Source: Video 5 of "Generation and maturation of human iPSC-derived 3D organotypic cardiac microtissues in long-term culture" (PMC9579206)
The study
The authors differentiate human iPSCs towards the cardiovascular lineage in a flat monolayer, dissociate them on day 15 and let them aggregate in low-attachment round-bottom wells without a scaffold. They keep these 3D human organotypic cardiac microtissues (hOCMTs) for weeks and test their composition, structure, metabolism and drug responses.

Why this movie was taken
It is the before-drug recording (0 µM, t=0) of the isoproterenol test; a companion movie is the recording at the maximum dose, 1 µM. Isoproterenol is a beta-adrenergic agonist. The hOCMT is at about day 50. It is filmed at 37 °C and 5% CO2 in the transmitted-light mode of a confocal microscope, so the image is grey and no fluorescent marker is shown. It is a single panel with no printed clock; the methods give recordings equivalent to 60 frames per second for 15 s. Scale bar 200 µm. The paper does not name the separate parts seen in the frame, and does not say which of its two iPSC lines this is.

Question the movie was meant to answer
Before any isoproterenol, does the microtissue move, and if so where, how much and how often?

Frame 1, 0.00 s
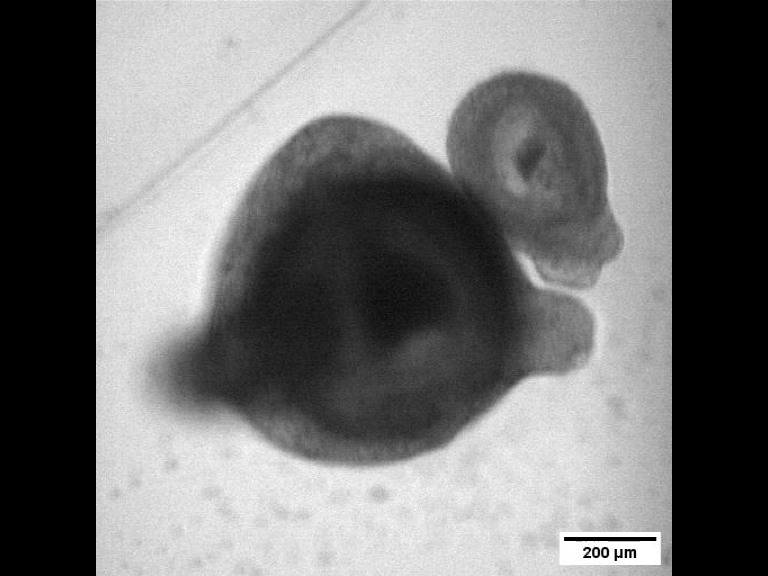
The hOCMT is a self-assembled cardiac tissue, about 50 days old, in which iPSC-derived cardiomyocytes are expected to work alongside non-muscle cells of the cardiovascular lineage. The main body is roughly 0.7 mm across, with a paler rim around a core that blocks most of the light, probably because the tissue is thickest there; transmitted light cannot separate dense muscle from matrix or dead cells. A short lobe projects beside a smaller, thinner body that touches the main one, and another projection lies out of focus on the opposite side. The smaller body's pale centre could be a cavity or merely thinner tissue, and whether the two bodies are electrically joined is unknown.

In other iPSC-cardiomyocyte preparations, cells depolarise spontaneously, gap junctions spread the action potential, and calcium entry triggers sarcoplasmic reticulum release that shortens the sarcomeres. Isoproterenol would act on this cycle through beta receptors, cAMP and PKA, typically speeding the beat and the relaxation. This recording sets the undrugged baseline of rate, extent and location of movement.

At this instant the tissue is intact, with smooth, continuous margins, but one frame cannot show whether it is contracted, relaxed or quiescent. Because the core is so opaque, motion should be easiest to read at the edges and lobes.

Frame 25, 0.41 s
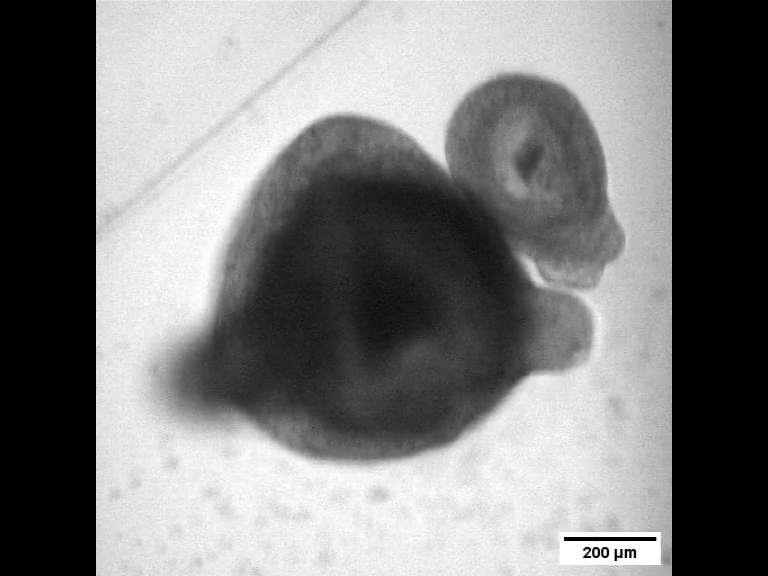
The hOCMT contracts without isoproterenol. The short lobe beside the smaller body leads: its tip draws in by about 17 µm between roughly 0.17 and 0.24 s. The upper margin dips by some 6 µm almost at once, and the out-of-focus projection swings toward the lower margin. The opposite flank starts in from about 0.24 s and is about 10 µm in by 0.41 s, with the projection now drawn in as well. The surrounding debris stays put, so the tissue itself is moving.

Such fast shortening fits cardiomyocyte sarcomeres pulling after calcium release, and is too quick for non-muscle contraction. The lobe tip moves most of the way back out as the flank comes in, while the lobe's base is carried outward by up to about 9 µm, so both lobe relaxation and a shifting main body contribute. The lower margin next to the lobe bulges out by about 10 µm, probably tissue squeezed aside.

The flank lags the lobe by just under 0.1 s, which could reflect slow conduction, a second pacemaker or passive dragging. The smaller body moves some 7 µm toward the main body and turns by about 1°, almost as a rigid piece, so it is probably carried. The beat rate cannot yet be read.

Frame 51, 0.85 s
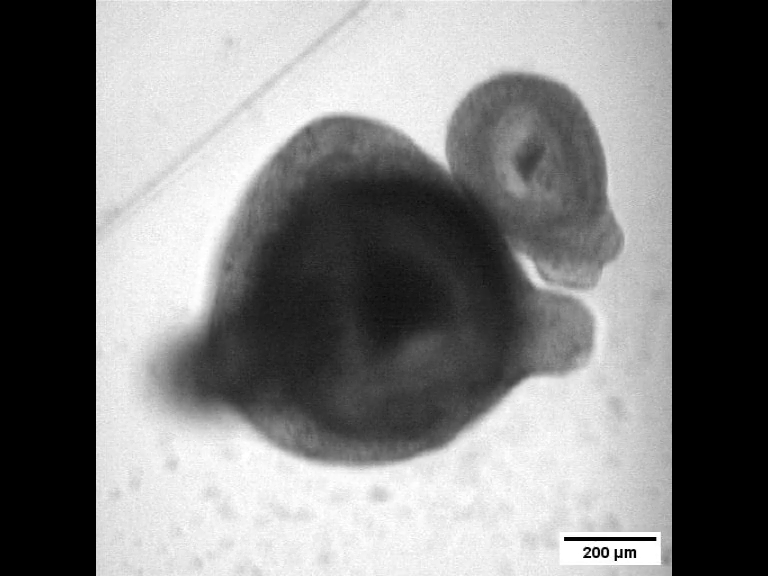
The hOCMT is relaxing, and the first beat is now nearly over. Its flank and the out-of-focus projection move back outward, mainly from about 0.45 to 0.65 s, and then creep only a few micrometres further. The flank recovers roughly 8 µm and the projection roughly 15 µm, while the middle of the lower margin drops by about 6 µm. The lobe tip is back at rest by about 0.45 s and stays there, whereas the lobe's base, which had been carried outward, slides back with the main body. The lobe therefore keeps lengthening while its tip is still, and part of the flank's return is the main body sliding back rather than lengthening.

The recovery fits cardiomyocytes clearing calcium, in other preparations mainly through SERCA and sodium-calcium exchange, so that cross-bridges release and stretched tissue recoils. Transmitted light cannot separate these steps.

The lobe does not draw in again before 0.85 s, more than 0.6 s after its first pull. If the rhythm is regular, the undrugged rate is below about 90 beats per minute. The smaller body returns more slowly than the lobe and is still displaced by 1-2 µm, as expected of a passive, carried piece.

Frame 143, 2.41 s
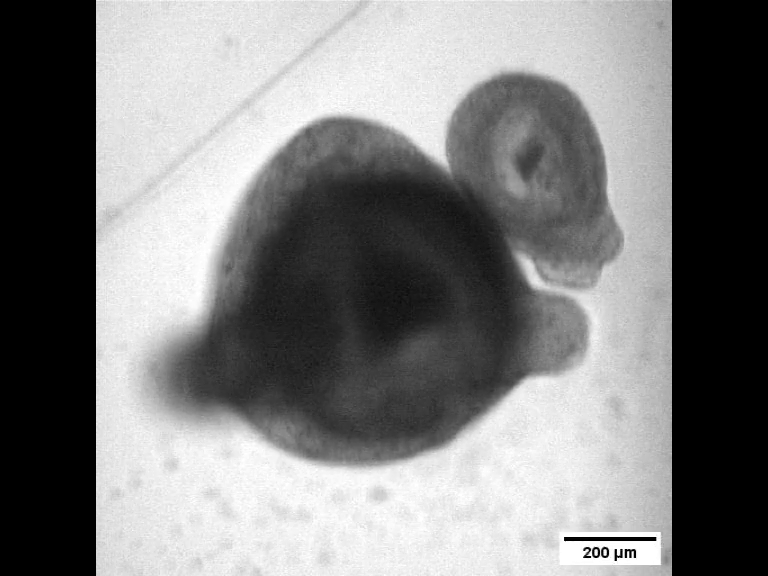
The hOCMT rests for well over a second and then starts a second beat, again from the short lobe. From 0.85 to 2.16 s the lobe, flank and out-of-focus projection essentially hold their positions. By 2.41 s the lobe tip has drawn in by about 13 µm while the flank has barely moved. The upper margin has dipped by about 4 µm, and the projection has swung some 6 µm toward the lower margin without being drawn in. Shortening or pull is therefore felt across the main body almost as soon as the lobe moves.

The lobe's two pulls are about 2.2 s apart, giving a provisional rate near 27 beats per minute from a single interval. During the pause, cardiomyocytes in other preparations slowly depolarise towards threshold; no voltage is seen here.

Leading twice makes the lobe or nearby tissue a plausible early-activation site, though an unseen pacemaker could lie deeper. Whether the flank follows with the same lag is not yet shown. The smaller body has only just begun to move, consistent with dragging.

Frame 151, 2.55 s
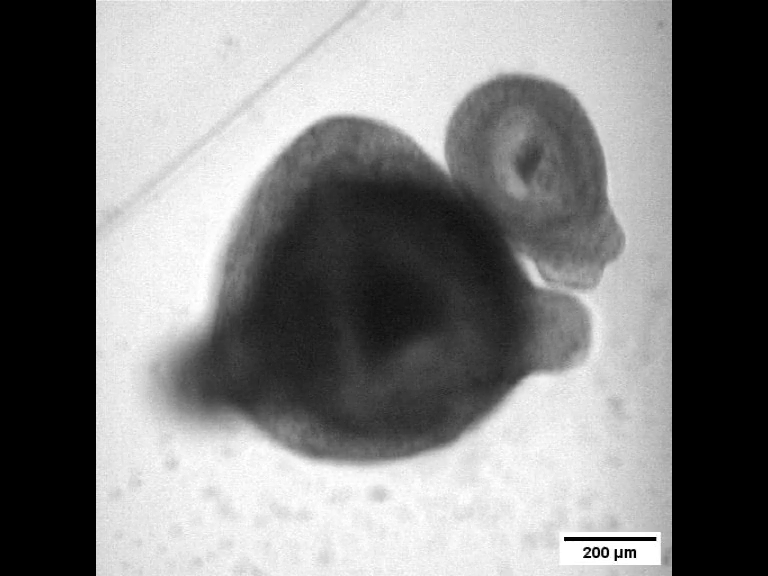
The hOCMT's second beat now reaches the far side of the main body, in the same order as the first: lobe, then flank. The lobe tip goes on to a full pull of about 17 µm by 2.45 s. The flank begins to come in at about that moment and is roughly 10 µm in by 2.55 s, with the projection's upper edge about 15 µm in. The middle of the lower margin rises by about 5 µm, but the stretch next to the lobe bulges out by about 10 µm. The lobe tip has already moved back out by about 10 µm, and its base is carried outward by some 8 µm, so the main body is shifting toward the lobe side as well as shortening.

The flank again lags the lobe by just under 0.1 s. This repeated order makes an independent second pacemaker less likely and favours linked activation, probably slow conduction through poorly coupled cardiomyocytes or a delay at the lobe's base. The flank's stillness while the lobe was already drawn in argues against simple dragging by the lobe, though deeper muscle could pull it. Flank timing gives about 2.2 s between beats, or 27 per minute. The smaller body again shifts by some 7 µm as one piece, toward the main body.

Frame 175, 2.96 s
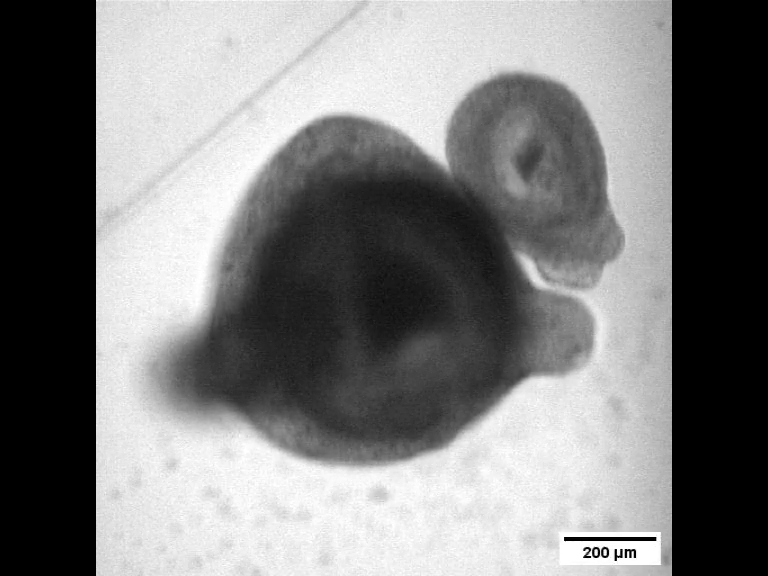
The hOCMT relaxes from its second beat, and the lobe that contracted first also recovers first. Its tip moves outward by the last 7 µm or so, mostly before about 2.65 s, while the opposite flank is still drawn in. The flank, out-of-focus projection and middle of the lower margin then move outward, mainly from about 2.65 to 2.82 s, with only a slow drift afterwards. The flank regains nearly 10 µm and the projection about 15 µm, most of what they lost. The lobe's tip stays in place while its base slides back with the main body, so the lobe regains its last length at this stage.

This staggered recovery supports linked but delayed activation, with cardiomyocytes near the flank probably clearing calcium and releasing cross-bridges later than those near the lobe. Different local relaxation rates or passive recoil could contribute. The flank shortened in about 0.12-0.15 s but takes some 0.3 s to recover, an asymmetry expected when calcium removal and recoil set the pace. Both beats thus end with near-full recovery. The smaller body drifts back slowly and gives no evidence of its own beat.

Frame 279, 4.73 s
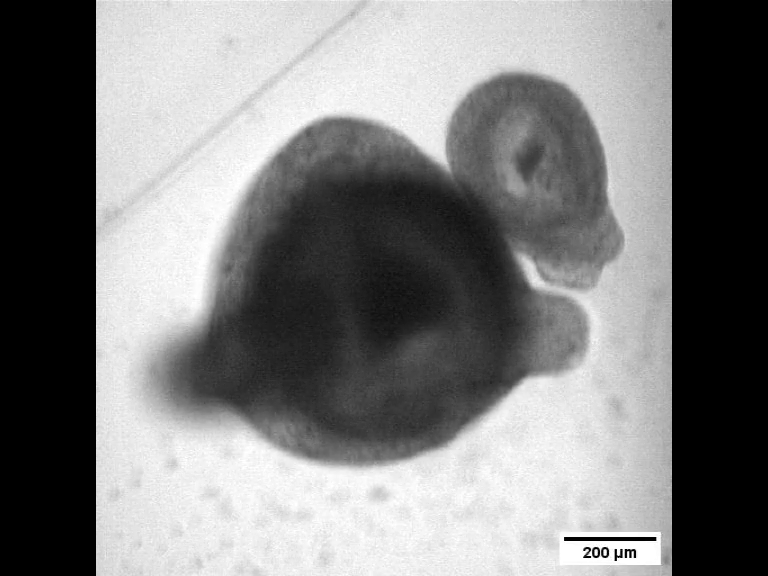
The hOCMT rests through another long pause and then begins a third beat, again from the short lobe. Lobe, flank and out-of-focus projection hold their relaxed positions through 4.44 s. By 4.73 s the lobe tip has drawn in by about 12 µm, much as in the second beat, while the flank has hardly moved. The upper margin dips by about 4 µm and the projection again swings some 6 µm toward the lower margin without drawing in, so tension from the lobe side already reaches both sides of the main body.

Three lobe pulls span about 4.5 s, with intervals of 2.2 and 2.3 s, or 26-27 beats per minute. That fits a steady intrinsic rhythm, with cardiomyocytes probably drifting back to threshold during each pause.

Leading three times running strengthens the case for a stable early-activation site in or near the lobe. The smaller body shows no beat during the rest, so independent pacing there looks unlikely so far.

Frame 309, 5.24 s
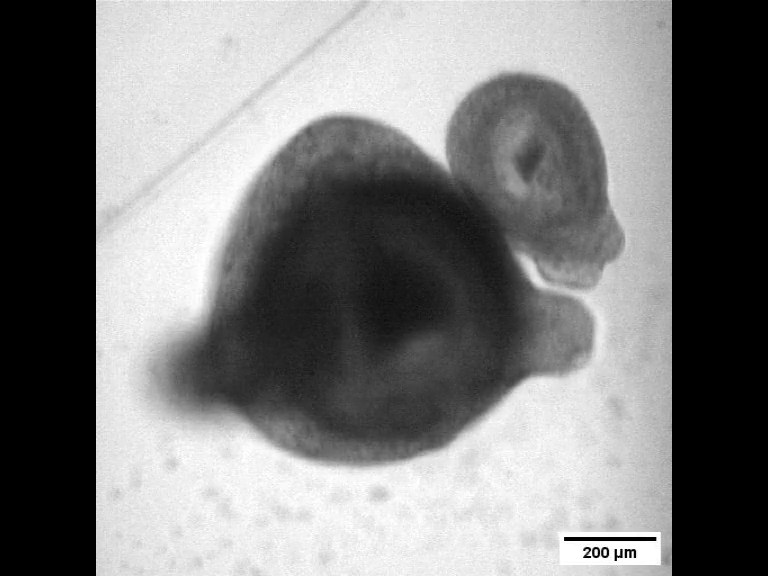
The hOCMT completes its third beat: contraction reaches the far flank after the lobe has pulled in, and then both sides relax. The flank begins drawing in at about 4.77 s, reaches nearly 10 µm of inward travel by about 4.90 s, and returns mainly by about 5.15 s, with the out-of-focus projection drawing in about 15 µm over the same period. The lobe tip reaches a full pull of about 17 µm near 4.75 s and is back out by about 4.97 s. Opposite sides are therefore in different phases, although the lobe's base is carried outward by up to 9 µm, so part of the tip's return is the main body shifting toward it.

The same lobe-to-flank order in all three beats strengthens the case for linked, delayed activation, probably by cell-to-cell conduction, although mechanical transmission cannot be excluded. Flank timing again gives about 2.3 s between beats, agreeing with the lobe.

Near-full recovery suggests cardiomyocytes clear enough calcium to relax well before the next beat, with only a couple of micrometres left to recover. The smaller body moves about 7 µm with the contraction and drifts back slowly, without a beat of its own.

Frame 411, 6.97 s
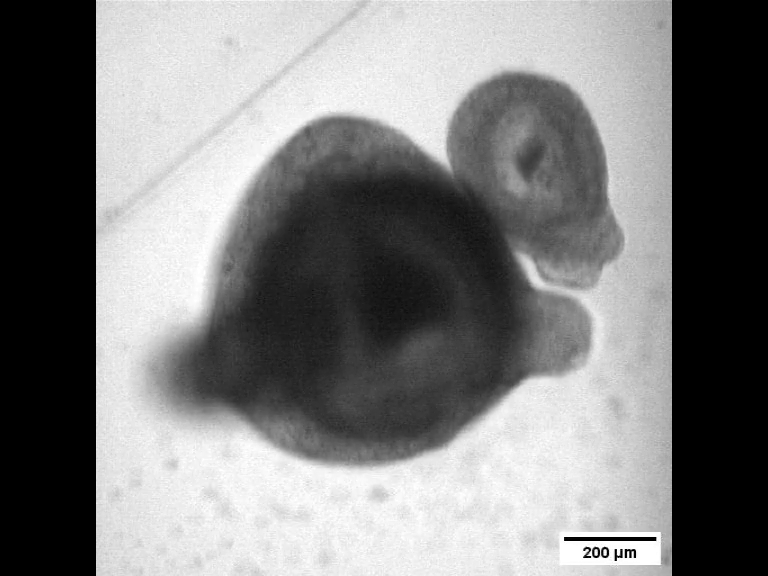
The hOCMT rests again and then starts a fourth beat, once more from the short lobe. Lobe, flank and out-of-focus projection hold their relaxed positions through 6.68 s. By 6.97 s the lobe tip has drawn in by roughly 6 µm, about half of what was seen at the start of the second and third beats, while the flank has not moved. The beat is therefore probably caught early, with cardiomyocytes in or near the lobe already shortening and activation yet to reach the far side. A weaker beat cannot be excluded from this moment alone.

Four lobe pulls now span about 6.8 s, tightening the mean interval to 2.2-2.3 s, or 26-27 beats per minute. The repeated order and quiet pauses fit one dominant intrinsic pacemaker, though its location can only be inferred from motion.

The smaller body stays still during the pause and has not yet moved at this earliest phase, so it follows the lobe rather than leading it.

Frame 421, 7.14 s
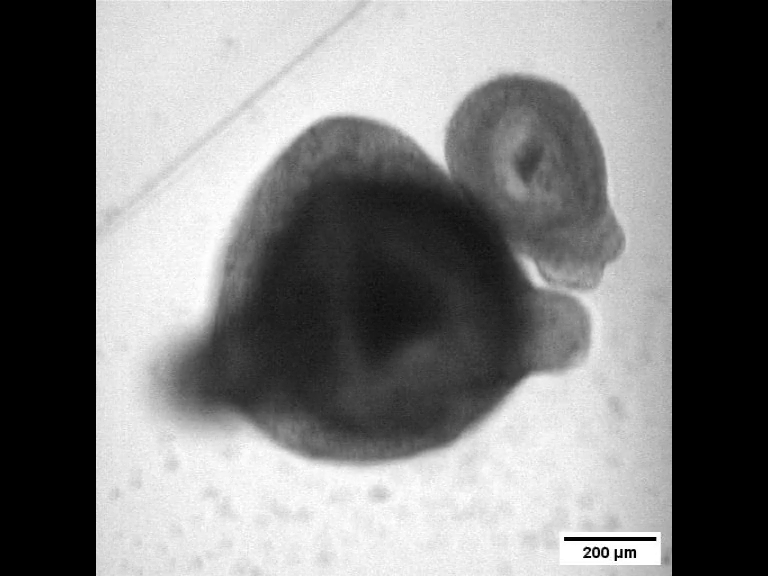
The fourth beat now crosses the hOCMT in the usual lobe-first order. The lobe continues to draw in by roughly another 11 µm until about 7.03 s, then starts moving back out. Its pull therefore matches earlier beats, so the small displacement at 6.97 s was an early phase of contraction rather than a weaker beat.

The far flank hardly moves at first, then shifts inward by nearly 10 µm, mainly after about 7.04 s. The projection first swings toward the lower margin and then draws in by about 15 µm. The middle of the lower margin rises by about 4 µm, but beside the lobe the margin bulges out by about 10 µm, so tissue is being pushed aside there while the rest shortens. This fourth repeat fits activation spreading with a stable delay, probably through coupled cardiomyocytes, though mechanical pull may add to it.

The flank's beats remain about 2.3 s apart, near 26-27 per minute. The smaller body has shifted by up to 7 µm toward the contracting main body, keeping its own shape almost unchanged, which fits dragging, although weak contraction of its own cannot be excluded.

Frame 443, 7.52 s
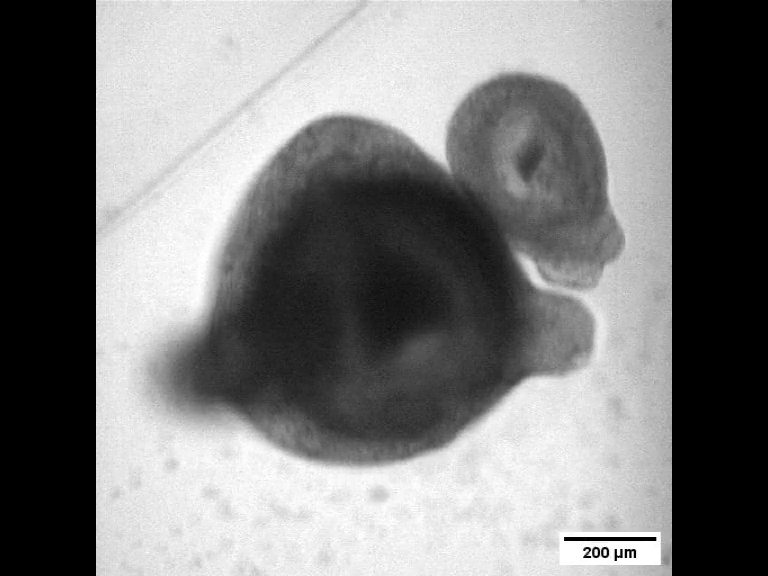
The hOCMT relaxes from its fourth beat, again with the lobe ahead of the far flank. The lobe tip moves out by about 8 µm, essentially by 7.26 s. The flank and out-of-focus projection stay drawn in until about 7.21 s, then recover roughly 10-15 µm mainly by 7.40-7.45 s, with a slow drift of a micrometre or two left. The middle of the lower margin drops by some 5-7 µm after its latest rise, and the bulge beside the lobe subsides over the same time, so the main body regains its resting shape in more than one direction.

The main visible motion, from first lobe pull to most of the flank recovery, lasts roughly 0.5-0.6 s of a cycle of about 2.3 s. The cardiomyocytes therefore probably have ample time to clear calcium and let the tissue recoil. In other preparations, beta-adrenergic PKA phosphorylates phospholamban and speeds SERCA, so this flank recovery of about 0.3 s is a useful undrugged reference.

The smaller body has come back by about 3 µm and still lies some 2 µm from rest, a slow passive return, as expected if it is simply being carried.

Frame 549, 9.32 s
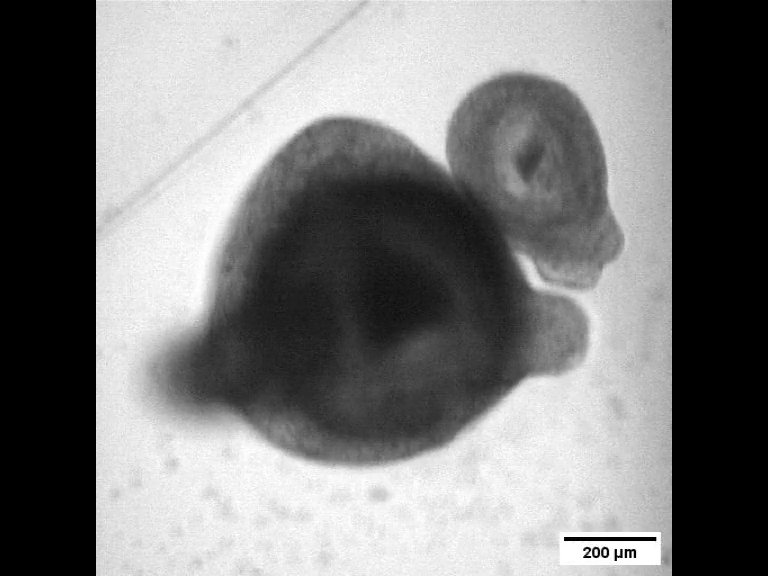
The hOCMT stays relaxed for at least 1.4 s and then starts a fifth beat, again at the short lobe. Lobe, flank and out-of-focus projection hold their positions through 9.01 s. By 9.32 s the lobe tip has drawn in by roughly 13 µm, most of its full pull in earlier beats. Five lobe pulls now give a mean interval of about 2.3 s, or 26-27 beats per minute, as expected if one intrinsic pacemaker brings the cardiomyocytes to threshold each cycle.

The upper margin dips by about 4 µm, while the far flank has not moved. The projection has swung some 5 µm toward the lower margin and about 3 µm outward, as it does at the start of each beat. Early-activated muscle near the lobe is therefore probably shifting or stretching tissue that is not yet contracting; models of hearts activated out of step also show a delayed wall being stretched before activation [PMC10716988]. Contraction of the projection's own lower side is an alternative. The still flank weakens the idea that the lobe simply drags it inward, and fits delayed activation there.

The smaller body shows no beat during the pause.

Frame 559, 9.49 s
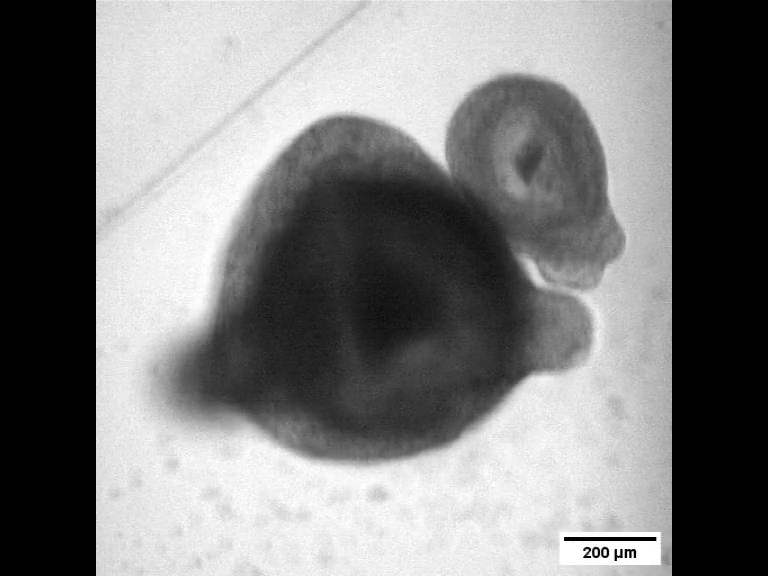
The fifth beat reaches the hOCMT's far flank, again after the lobe. The lobe tip completes its pull of about 17 µm and holds near it until about 9.37 s, then moves back out by about 12 µm. The flank starts in at about 9.35 s and is some 10 µm in by 9.49 s, with half of that travel made by about 9.38 s. The out-of-focus projection reverses its earlier outward swing and draws in by about 15 µm, as expected if tissue first pushed or stretched by the lobe side is now shortening itself.

The lobe's base is carried outward by about 8 µm as the flank comes in, so some of the lobe's outward travel is carriage by the main body rather than its own relaxation. The middle of the lower margin rises by about 6 µm while the stretch beside the lobe bulges out by about 9 µm, so the tissue changes shape across that axis rather than only sliding.

Flank timing over five beats averages about 2.3 s, or 26-27 per minute, consistent with stable activation and delay. The smaller body shifts by up to 7 µm as one piece, still consistent with dragging.

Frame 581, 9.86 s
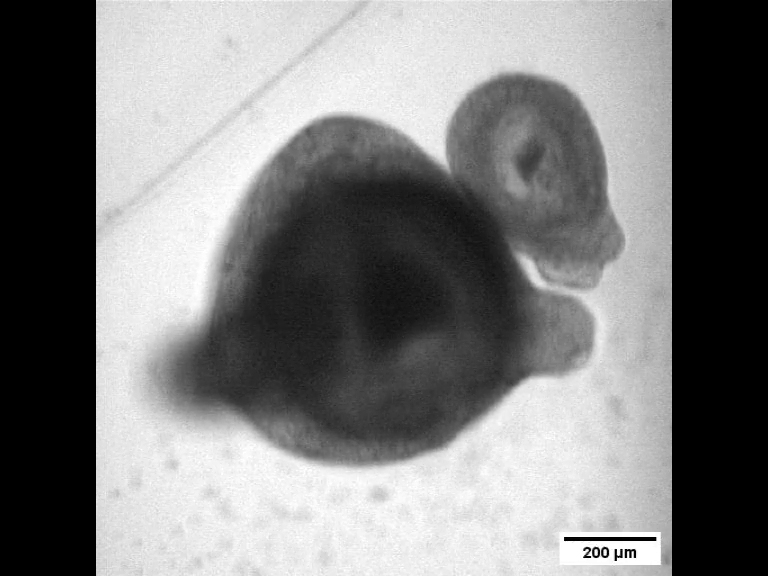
The hOCMT relaxes from its fifth beat, and this recovery helps separate two causes of the lobe's outward movement at 9.49 s. The flank stays drawn in until about 9.58 s, then moves outward by nearly 10 µm, mostly by about 9.74 s with a small further drift, and the out-of-focus projection regains about 15 µm. The middle of the lower margin drops by about 6-7 µm over the same time.

As the flank goes back out, the lobe's base slides back with it, so the carriage does reverse. The lobe tip does not follow: it gains perhaps another 4 µm outward and stays there. The lobe itself is therefore lengthening, with its cardiomyocytes probably clearing calcium before those near the flank. Elastic recoil could still help extend it.

Five beats have now ended with similar, near-full recovery and no build-up of residual shortening, so the undrugged relaxation looks stable at this rate. The smaller body drifts back by a few micrometres and shows no beat of its own.

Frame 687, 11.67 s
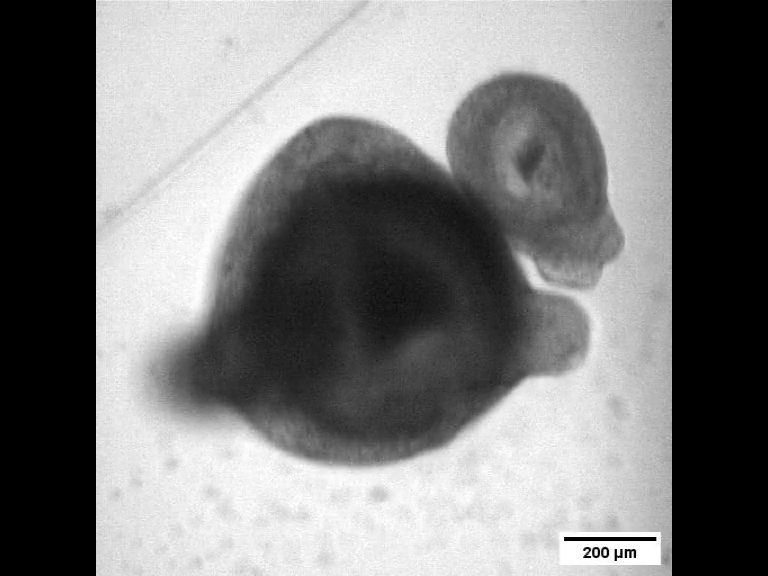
The hOCMT rests for about 1.5 s and then begins a sixth beat, again at the short lobe. Lobe, flank and out-of-focus projection hold their positions through 11.36 s. By 11.67 s the lobe tip has drawn in by roughly 12 µm, while the notch at its base shifts only a few micrometres. The lobe therefore seems to shorten itself rather than merely being pulled inward, which suggests contractile cardiomyocytes within it; the site of the pacemaker remains an inference.

The far flank has not drawn in, and the projection again lies perhaps a few micrometres outward, as early in the fifth beat. This fits tissue on that side still waiting for activation and being pushed or stretched by the lobe side.

Six pulls give a mean interval of 2.2-2.3 s, or 26-27 beats per minute, so the undrugged rhythm shows no obvious drift. The smaller body stays still through the pause, giving no sign of a beat of its own.

